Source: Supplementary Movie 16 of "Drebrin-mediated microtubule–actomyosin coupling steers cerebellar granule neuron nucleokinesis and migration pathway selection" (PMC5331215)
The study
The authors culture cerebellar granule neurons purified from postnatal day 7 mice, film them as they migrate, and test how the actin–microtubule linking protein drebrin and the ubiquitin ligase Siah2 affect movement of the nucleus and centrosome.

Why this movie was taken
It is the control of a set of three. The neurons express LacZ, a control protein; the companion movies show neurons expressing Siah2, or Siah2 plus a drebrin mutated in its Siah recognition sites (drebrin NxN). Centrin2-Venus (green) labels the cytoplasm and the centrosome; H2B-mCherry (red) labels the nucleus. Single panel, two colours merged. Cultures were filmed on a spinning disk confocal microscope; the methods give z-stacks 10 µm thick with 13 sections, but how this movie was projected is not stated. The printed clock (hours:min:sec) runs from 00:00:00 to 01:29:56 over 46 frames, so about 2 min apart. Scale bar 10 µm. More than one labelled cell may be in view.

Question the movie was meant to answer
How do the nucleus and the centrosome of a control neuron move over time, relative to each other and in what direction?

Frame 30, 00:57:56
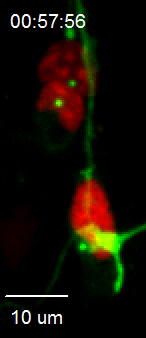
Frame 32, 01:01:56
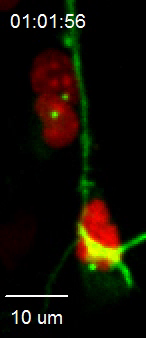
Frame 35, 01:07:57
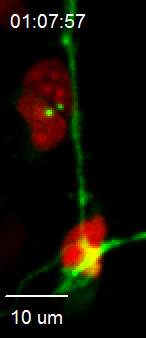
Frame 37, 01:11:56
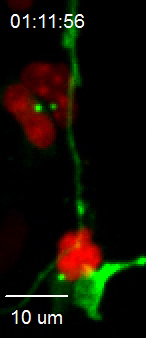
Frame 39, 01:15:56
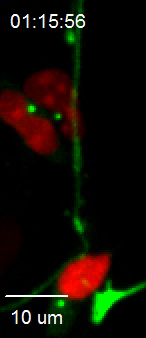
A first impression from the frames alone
Nucleus becomes lobed under overlapping neurites and turns smooth once they leave. Seen: at frames 31-35 the cone spreads as an X or an oblique band across the nucleus, one arm reaching the place where the fibre meets the nucleus, and the H2B-mCherry nucleus looks divided into lobes. At frames 37-38, with the cone mostly off, a groove remains along the fibre. By frame 39 both have largely slid off and the nucleus is a smooth spindle. Advance is slow during the period of overlap. Inference: neurites of other cells may clasp, indent and perhaps brake a moving soma. Bright overlap can imitate lobes at frames 31-35, but the groove at frames 37-38 lies under only a dim fibre and is harder to dismiss.

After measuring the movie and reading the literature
Nucleus briefly lobed where a nerve fibre crosses
In one migrating brain neuron the nucleus looks pinched for about four minutes near a thin fibre that crosses it and is smooth once past the fibre, but whether the fibre causes this is untested, and neither the bright growth cone nor the fibre is shown to slow the cell.

The key test, whether the fibre touches and presses the nucleus, cannot be run: the file has no z information, membrane label or intervention. There is one event in one nucleus over three frames, and no randomised-position test was run. Everything below is coincidence in projection.

A granule neuron moves by dragging a soft nucleus after its centrosome. Here the nucleus passes a thin fibre, apparently from another cell, while a bright growth cone sweeps across it. The first reader thought both made it lobed and perhaps held it back.

The growth-cone half does not stand. In the red histone channel alone, frames 31-35 show a compact nucleus with no X or band, about as convex as later frames without neurites. Red is not dimmer beneath the cone. The lobes were mainly red patches between yellow ones in the merge.

The thin-fibre half is partly there. At frames 36 and 37 a step in red brightness falls on the fibre within a pixel. At frame 38 a dimmer rear lobe is bounded by the fibre, with 0.93 and 0.63 um notches on it. A few minutes later the nucleus is smooth, with its flank beside the fibre.

Several measurements speak against a causal reading. The frame-38 notches lie on the fibre only at the highest of three thresholds; at the others the main notch is 0.79 um off. The largest frame-37 notch is over 1.4 um away. The frame-38 step is weak, and the dip under the fibre is 3% or absent. None of six sampled earlier crossings shows a dip, though small notches lie on the fibre at frames 20 and 25. Nuclei also become lobed without a crossing neurite in two of four companion movies, and none of the four offered a crossing to test.

Braking is not supported: the nucleus moved at 0.57 um/min while lobed, as before the slowdown, and stalled after release. Stop-and-go is normal for this motility.

The source paper uses the movie as a control for directed movement; Figure 8c, which shows this experiment, and the text and supplements searched do not mention the shape change. The nearest known work, PMC9376816, shows transient nuclear invaginations around posts and collagen fibres without slowing. What would be new is a live neurite doing this to a migrating neuron. I rate indentation and chance folding about equally likely; the original z-stack would decide.

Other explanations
1. Self-generated nuclear folding with the fibre crossing by chance (about 0.45, equal to the leading reading). For: C-shaped nucleus around the centrosome early in this movie, lobed nuclei without neurites in Movies 17 and 18, off-fibre notches, no dip in 6 earlier crossings. Against: step at 36-37 and frame-38 partition follow the fibre and are not at the centrosome. The cell's own actomyosin or microtubules as the cause are included here; no label separates them.
2. Overlap or display artefact. For 31-35, most of the lobed impression (about 0.85 for that part). For 36-38, about 0.1: the notches are in red alone and bleed is small, but they are 4-6 px deep at most.
3. Neurites brake the soma (about 0.1, a separate claim). For: 0.19-0.31 um/min at 25-35. Against: slowing starts before substantial cone overlap, 0.57 um/min while lobed, -0.04 after release; this motility is saltatory.

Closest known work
Nearest: PMC9376816 (opened by passages). Nuclei of fibroblasts, epithelial and breast cancer cells form transient local invaginations around about 1 um posts, and fibroblast nuclei around single 0.4 um collagen fibres, keep their overall shape and are not slowed by posts. Same: slender object, local notch, transient, no braking. What would be left as new: a live neurite as the object and a neuron as the cell; that paper ties shape recovery to lamin A/C, which is very low in migrating neurons (PMC7080992).
PMC7080992 (opened by passages): review; neuronal nuclei deform extensively in constrictions of brain tissue, citing Wu et al. 2018, which I did not find or open (a check was a wrong id). Confinement, not one crossing fibre.
PMC11310688 (opened by passages): motors move and rotate granule cell nuclei, helping passage through narrow space.
PMC13661264 (opened by passages): neural crest nuclei deformed by tissue confinement.
PMC6627020 (abstract only): nuclear deformation and recoil in pores.

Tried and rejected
Lobes at 31-35 as real division: rejected in red alone. Red loss or bleed under green: rejected. Dark groove line along the fibre: came out against (3% at 38, none at 36-37). Step centred on the fibre at frame 38: came out weak (+5). Fibre always marks the nucleus: came out against (0 of 6 earlier crossings with a dip). Large concavities at 39-40: scale-bar artefact. Braking: came out against; the reference nucleus partly leaves the field after about frame 34, so late relative speeds are approximate, though the raw speed agrees on the stall (0.05 um/min). Not run, with no calls left: randomised-position test, and the fifth companion movie.

